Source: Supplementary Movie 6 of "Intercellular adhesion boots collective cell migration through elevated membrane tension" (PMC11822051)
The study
The authors put an artificial, light-switchable adhesion molecule, Cph1-PM, on the surface of MDA-MB-231 cells, which lack E- and N-cadherin. Cph1-PM has no intracellular domain to bind actin. It pairs between neighbouring cells under red light and comes apart under far-red light. They ask how such adhesions affect migration, using scratch wounds.

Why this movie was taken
It is the drug-treated version of the wound assay. All cells are the stable line Cph1-PM-MDA, given the cofactor PCB, with VU-0285655-1 (VU, 5 µM), an inhibitor of the enzyme phospholipase D2, in the medium throughout. Left panel: far-red light (adhesions off). Right panel: red light (adhesions on). Phase contrast, 10× objective, no fluorescent marker. The wound was made with a pipette tip 4 h before imaging. By the methods, one image every 10 min for 16 h; no clock is printed. White scale bars 100 µm.

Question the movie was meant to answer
With phospholipase D2 inhibited, how do the cells move into the wound under each light, and do the two panels differ?

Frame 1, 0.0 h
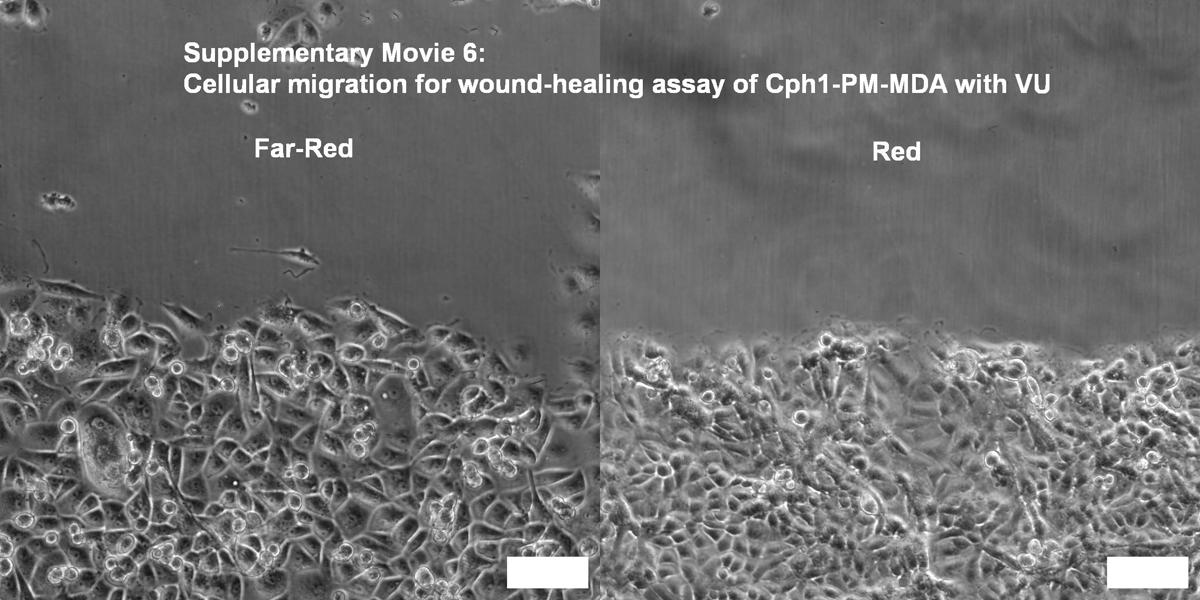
These are MDA-MB-231 breast cancer cells, which normally crawl largely as individuals, by extending actin-driven protrusions, gripping the substrate and pulling up the rear. Without E- or N-cadherin, they lack the main junctions that would couple neighbours to each other's actin. Cph1-PM replaces only the outer half of such a junction: red light lets it pair across cell contacts, but it cannot hold actin directly. Phospholipase D2 makes phosphatidic acid, a membrane lipid. In neutrophils it links high membrane tension to the kinase complex mTORC2 and so limits actin assembly, and this inhibitor raises membrane tension there (PMC4900667). Inhibiting it in both panels tests whether adhesion still alters migration without that tension signal.

Four hours after scratching, both sheets still border a mostly open wound. Under far-red, polygonal cells pack closely, so contact alone does not show that Cph1 is paired. Several edge cells are elongated, and one spindle-shaped cell with a long, thin process lies alone in the gap near the edge, either an early migrant or a scratch survivor; a smaller rough cell lies farther out, and cells of the opposite border are already partly in view. Rounded, bright cells are probably dividing or poorly attached. Under red, the cells look smaller and more crowded, behind a fairly even front with no comparable lone cell beside it. Crowding itself can drive spreading, so this starting difference must be weighed in any comparison; one frame shows no migration yet.

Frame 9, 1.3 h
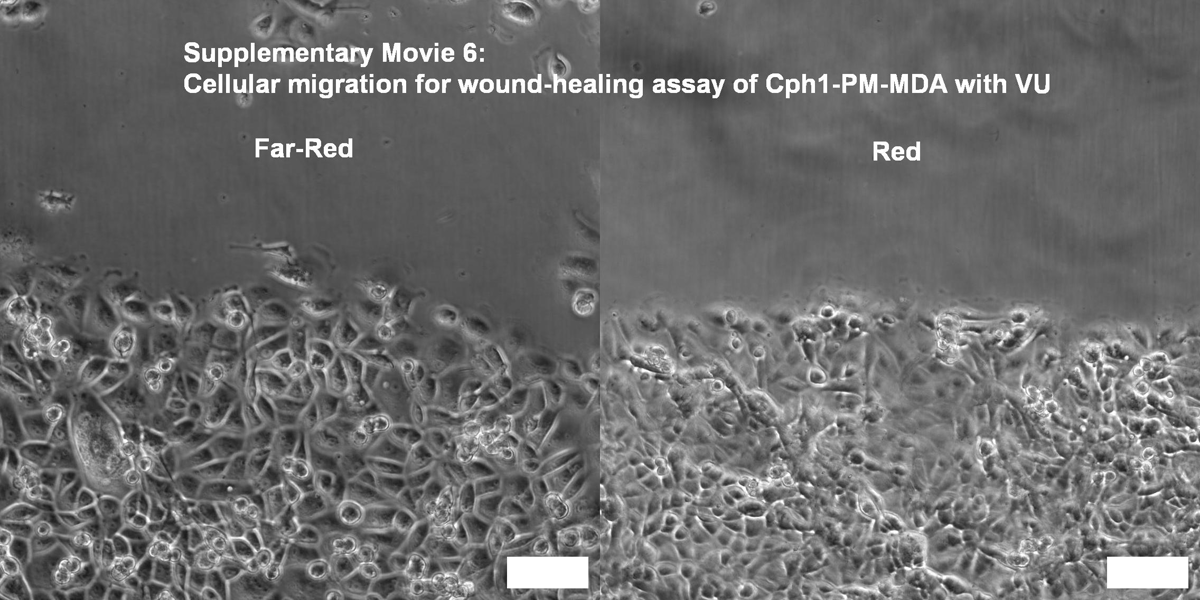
Both sheets are already moving into the wound, so cells with phospholipase D2 inhibited can still protrude and crawl. If the enzyme mainly restrains actin assembly, as in neutrophils, this is not surprising; incomplete inhibition is also possible. Each front gains about 30 µm, with no clear winner yet.

Under far-red, edge cells that began as spindles flatten into broad, ruffled fronts, probably actin-driven lamellipodia pulling on the substrate. One front cell spreads within the first half hour, then crawls ahead until it reaches the lone cell. That lone cell is alive: from about 1.0 h it draws in its pointed front, rounds briefly, and slides roughly 25 µm back along its own long process, so its trailing end is becoming its front. The turn starts just before the two cells visibly touch. The cells behind shift less but stay packed, so the front probably advances by spreading as well as crawling.

Under red, the front moves as a fairly straight line and no cell breaks away, carrying its bright clusters along. Paired Cph1 could hold neighbours together, but crowding could produce the same even advance.

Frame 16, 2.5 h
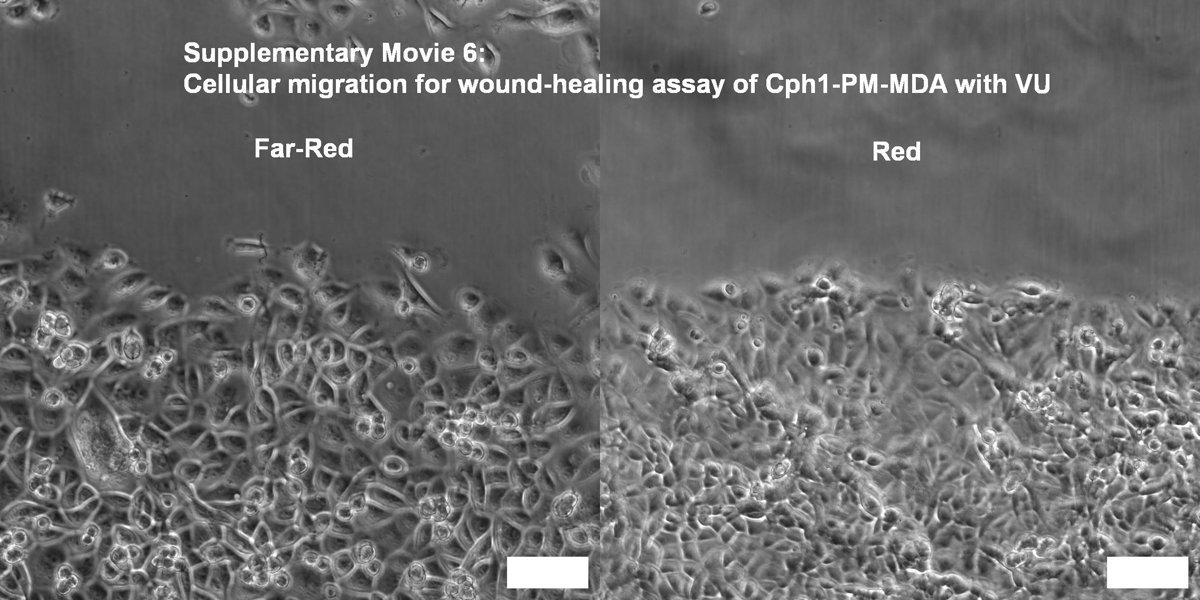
Both sheets keep advancing by a similar amount, roughly 20 to 35 µm, but the pattern of movement now differs more than the distance. Under far-red, individual edge cells run ahead. After meeting the lone cell, the early leader turns aside and spreads again in open space, while the lone cell slides another 30 µm or so the other way along its former process and becomes a slim spindle; around 2.0 to 2.3 h a thin strand still joins them, probably a retraction fibre. Parting after contact resembles contact inhibition of locomotion, although the lone cell had begun to turn before the touch. Another edge cell moves forward with its rear stretched into a long tail, probably because it detaches slowly. A third elongates, then rounds up by 2.5 h, either retracting or preparing to divide. These uneven steps fit weakly coupled cells.

Under red, the front stays nearly straight with no breakaways. Behind it, the diagonal ridge of heaped cells flattens and some cells broaden, suggesting that crowding is being released toward the wound. Crowding therefore remains a strong alternative to Cph1 pairing.

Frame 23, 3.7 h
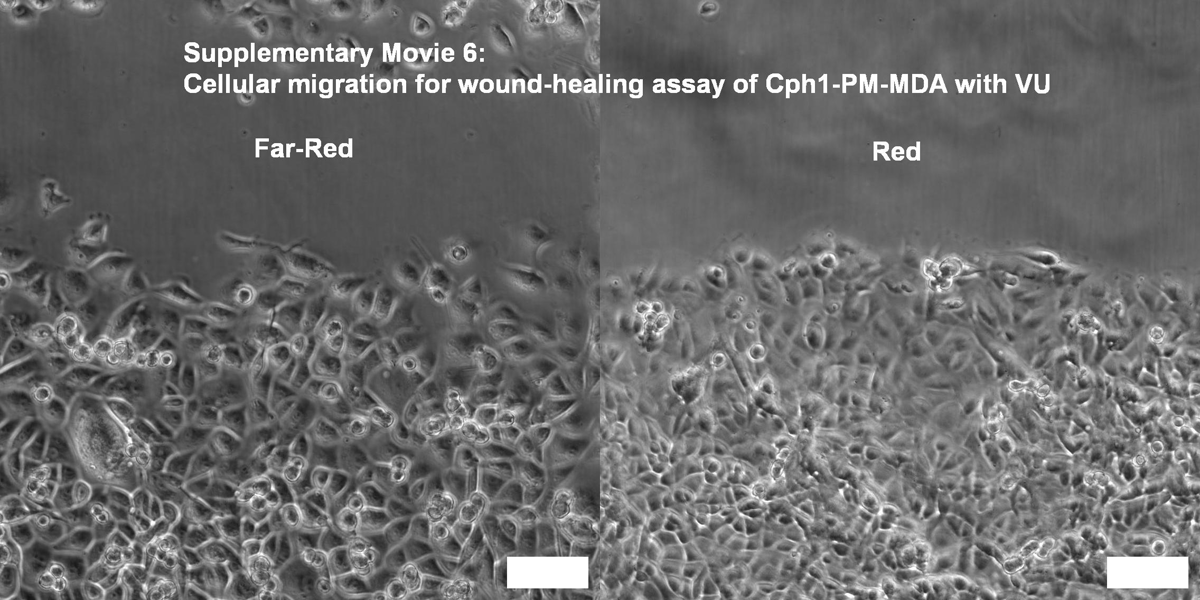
Under far-red, more edge cells leave the sheet while the continuous edge behind them advances only about 10 to 20 µm in the stretch I can follow. One edge cell, rounded at 2.5 h, respreads without dividing, stretches out, briefly parts from its neighbours by 3.3 h and moves roughly 40 µm away from the early leader, toward a small rough cell farther out in the gap. It alternates between compact and spindle shapes, as expected when a cell protrudes and then pulls in its rear. The early leader has nearly stalled and stretches along the edge, with the former lone cell still beside it as a long, tapering spindle. Rounded cells over the sheet gather into a row, so cells can clump with Cph1 switched off.

Under red, the front gains roughly 30 µm without breakaways, bulging slightly mid-edge. Bright clusters at and well behind the front shift similarly, so following cells are moving too. Since the start the red front has gained about 90 µm, against roughly 50 to 70 µm for the continuous far-red edge, so red is starting to lead, through Cph1 coupling, its denser sheet, or both.

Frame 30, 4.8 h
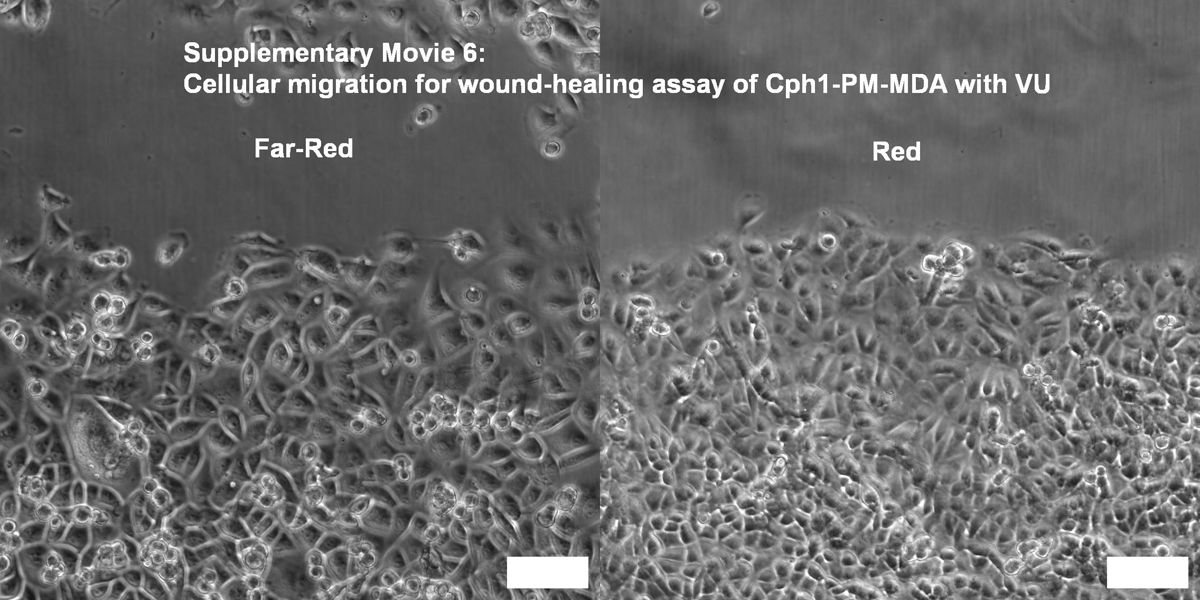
Both sheets keep closing the wound, but under far-red the front stays uneven because edge cells make and lose contact independently. One stretches from the edge, pulls free and shortens into an oval cell by 4.8 h, leaving a notch behind. Another rounds up by 4.5 h and becomes two adjoining cells by 4.8 h, probably a division, so cells can still proliferate with the inhibitor present. The early leader remains stalled while neighbours spread up behind it, and two cells from the opposite edge enter the gap. A very large, granular cell, perhaps polyploid, barely shifts deeper in the sheet, suggesting little bulk flow there.

Under red, most of the front gains about 15 to 30 µm together, but one cell now pushes ahead behind a thin, fan-shaped front, its narrow rear barely reaching the edge. That shows individual protrusion under red, not yet escape. Heaped cells behind continue to thin out, keeping release of crowding a plausible drive. Parts of the far-red edge gain similarly in this hour, but red keeps the lead it has built, about 110 µm since the start against roughly 70 to 85 µm.

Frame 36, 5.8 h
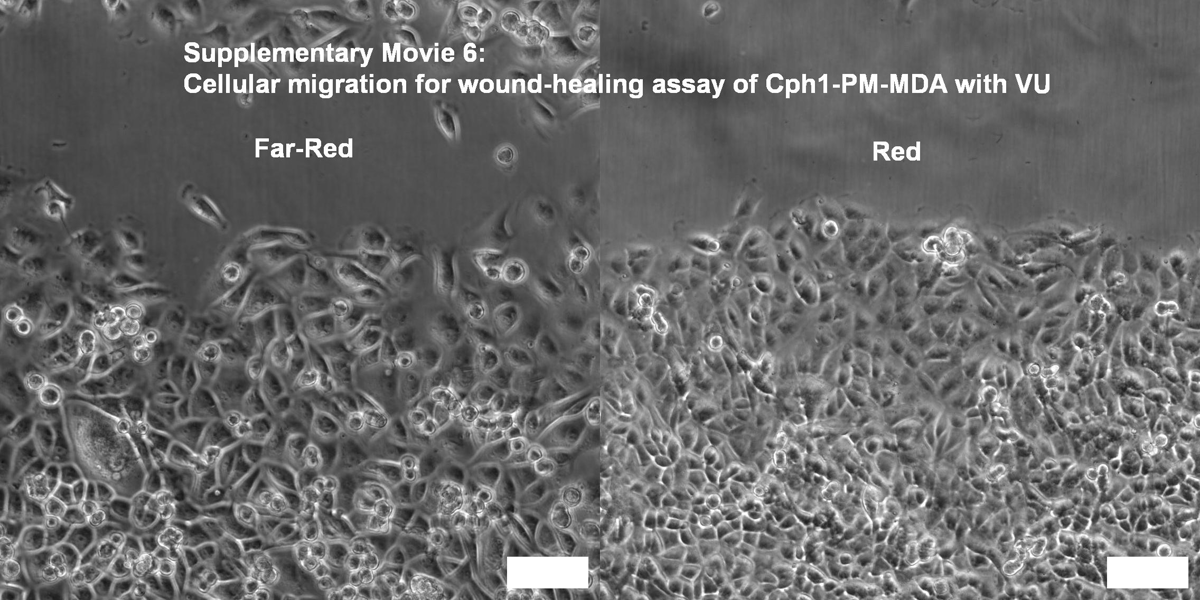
Free cells under far-red now travel much farther than either sheet, so phospholipase D2 inhibition leaves individual crawling intact, but that speed does not all go toward closing the wound. The oval cell that left the edge stretches into a spindle and crawls about 60 µm by 5.5 h, then rounds up, stalls and re-elongates along a new axis, probably rebuilding its actin front elsewhere. A cell from the opposite edge moves a similar distance, mostly along the gap, and partly turns back. The dividing edge cell bulges all over at 5.0 h, so its two halves look like a rough string, then calms and resolves into two round daughters that flatten back into the edge. This fits blebbing late in division, when a contracting cortex briefly loses hold of the membrane. The continuous far-red edge gains only about 10 µm and keeps its notch.

Under red, the front and its bright cluster move about 15 to 20 µm, widening red's lead to roughly 130 µm against 80 to 95 µm since the start. The cell ahead stretches out but keeps its rear at the edge and advances with it. Cells behind the front move forward too, whereas deeper cells stay compact and nearly still, consistent with coupling or with crowding released from the free edge.

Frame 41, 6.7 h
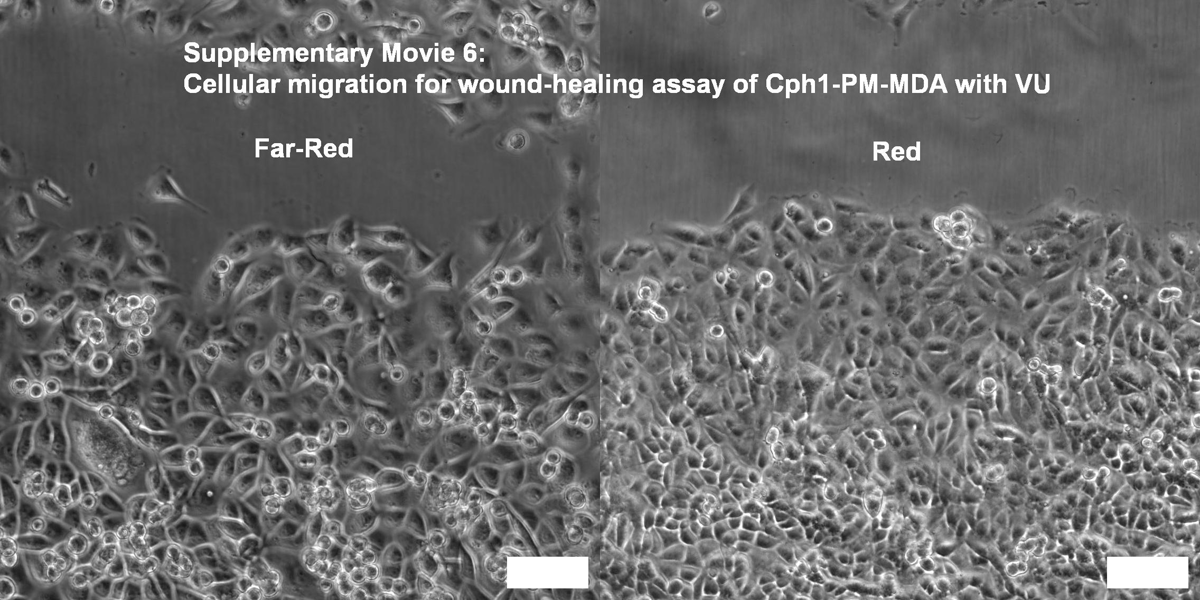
Cells under far-red keep crawling but hold direction poorly, so their motility converts inefficiently into wound closure. The spindle cell that had left the edge hardly moves until about 6.2 h, then broadens at one end and travels roughly 40 to 50 µm, largely along the gap, trailing a thin tail. This fits a rebuilt actin-rich front with slow rear release. The spindle and the rounded cell from the opposite edge drift back toward it. The continuous edge gains about 10 to 15 µm, and its notch persists. Deeper in the sheet, more rounded cells gather in clumps, from division or loosening attachment.

Under red, the front and its large bright cluster advance about 15 to 25 µm, slightly more, while smaller clusters behind follow by about 15 µm. The forward cell stalls and the edge catches up, weakening the case for an escape. Following cells thus contribute to the advance, but Cph1 coupling and relief of the denser packing both still explain it.

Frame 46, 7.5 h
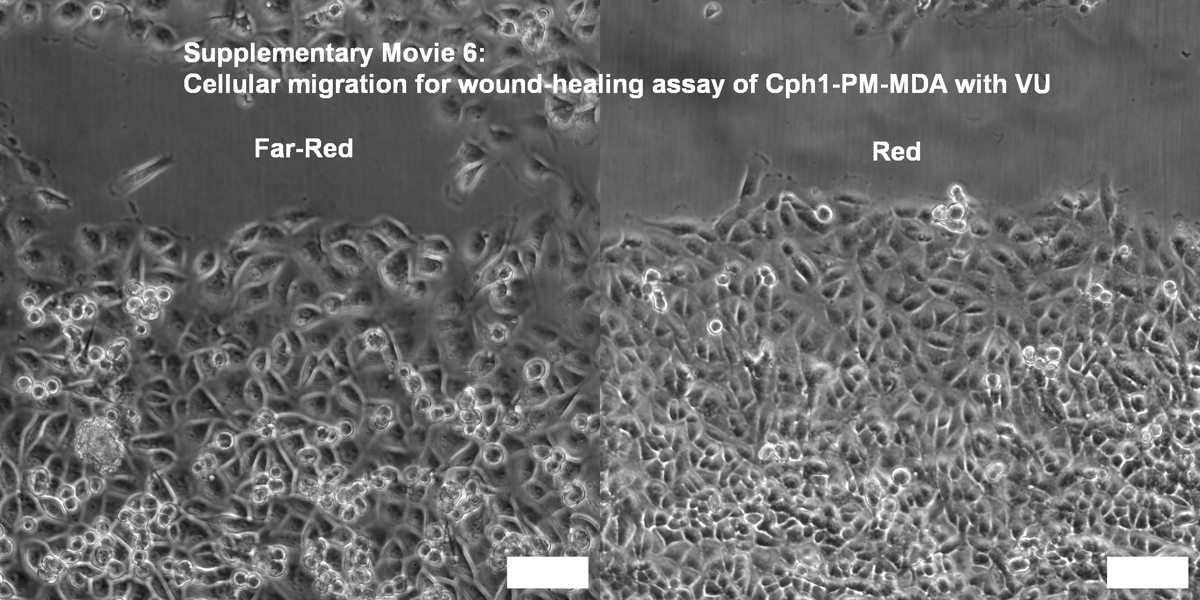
A giant far-red cell deep in the sheet abruptly loses its spread shape, rounding up within one interval by 6.8 h. Its surface turns rough and lobed by 7.5 h, as expected when contracting cortical actin detaches from the membrane and blebs form. Death is probably more likely than division, since no daughters separate, but mitotic rounding of a polyploid cell remains possible.

The far-red edge barely advances, but its notch shrinks as a rounded cell beside it respreads and neighbours fill in. Loose cells still turn: the spindle shifts about 30 µm, mostly along the gap, and elongates on a new axis, while a cell from the opposite edge reverses its retreat, crawls roughly 50 to 70 µm and fans out.

Under red, the front gains about 15 µm, little slower than before, and the forward cell's tip extends roughly 40 µm while a second edge cell protrudes. Both stay attached, so red-lit cells can protrude individually, and coupling, if present, may restrain detachment rather than protrusion. Cells of the opposite red border now spread into view.

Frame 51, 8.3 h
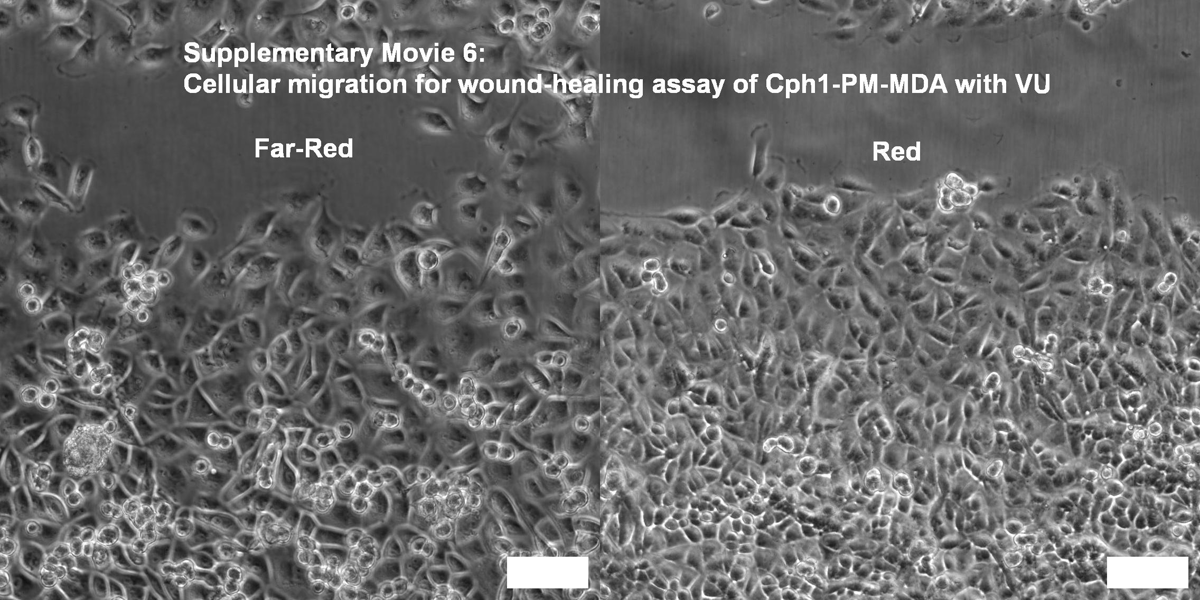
Far-red cells now close the wound partly by crossing it individually, so their wandering can become useful when it meets a border. The fanned-out cell from the opposite edge stretches, then crawls roughly 70 to 80 µm to the main front, rounding beside it by 8.3 h. The loose spindle repeatedly shortens and re-elongates, travelling a similar distance along the gap toward cells at the wound's side. The continuous edge gains only about 10 to 20 µm, with uneven pointed protrusions.

The giant cell stays rounded and rough without dividing, somewhat favouring death over mitosis, though mitotic arrest remains possible. A nearby rounded cell becomes irregular, breaks into a rough string at 7.8 h and then resolves into two bodies from 8.0 h, ending as an adjoining pair: another probable division with strong, reversible blebbing.

Under red, the front gains about 10 to 25 µm. The forward cell thins and nearly or fully detaches, weakening the idea that coupling restrains detachment. Clusters just behind advance about 15 µm, deeper ones less: followers still move, but this gradient cannot separate Cph1 coupling from crowding relief.

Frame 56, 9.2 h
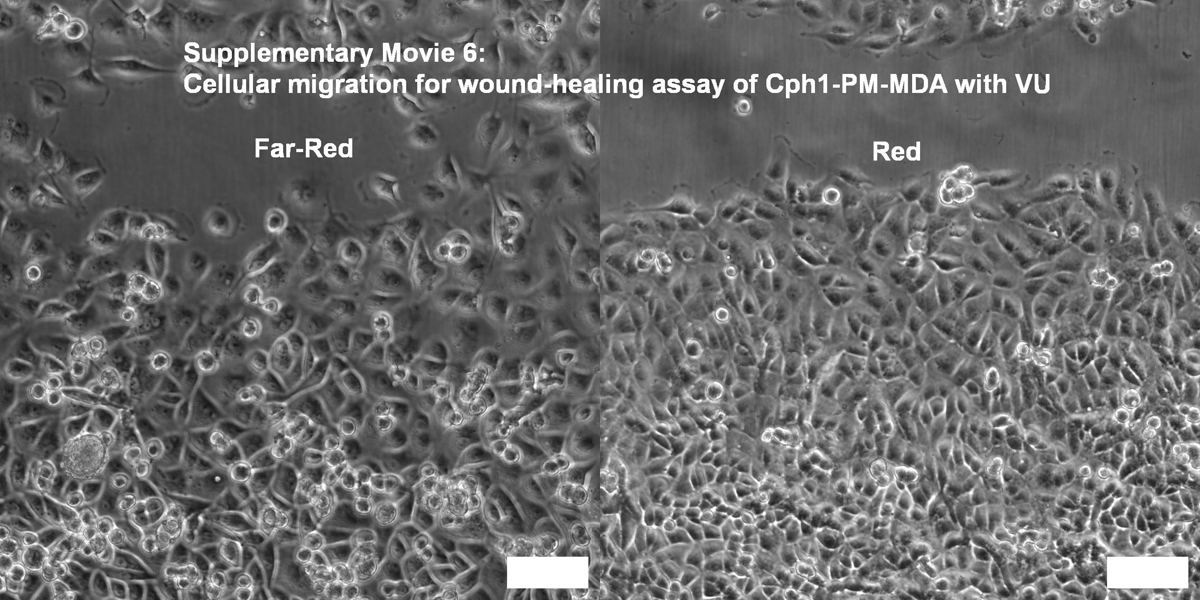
One cell under red light leaves the sheet completely, so Cph1 adhesion, if engaged there, does not hold every edge cell. By 8.7 h the forward cell opens a fan-shaped front, probably a lamellipodium, with a thin rear. It crawls about 55 µm and then rounds up in the gap by 9.2 h. The sheet behind advances only about 10 to 15 µm. Cells within roughly 200 µm of the edge keep pace at about 10 µm, while those more than about 300 µm back move only about 2 µm. The forward movement thus fades with distance, as either coupling or crowding relief would predict.

Under far-red, the continuous edge gains little, but at one flank of the wound cells from both borders already mingle. An edge cell, probably the one that crossed earlier, crawls on roughly 50 to 60 µm, mostly along the gap. Clumps of rounded cells behind it loosen, and a few travel toward the edge, probably carried on moving cells below. Several spread cells round up; one, round by 8.7 h, becomes an adjoining pair by 9.2 h, probably a division. A red-lit cell does much the same. The giant cell becomes more circular but stays granular and undivided, leaving its fate open.

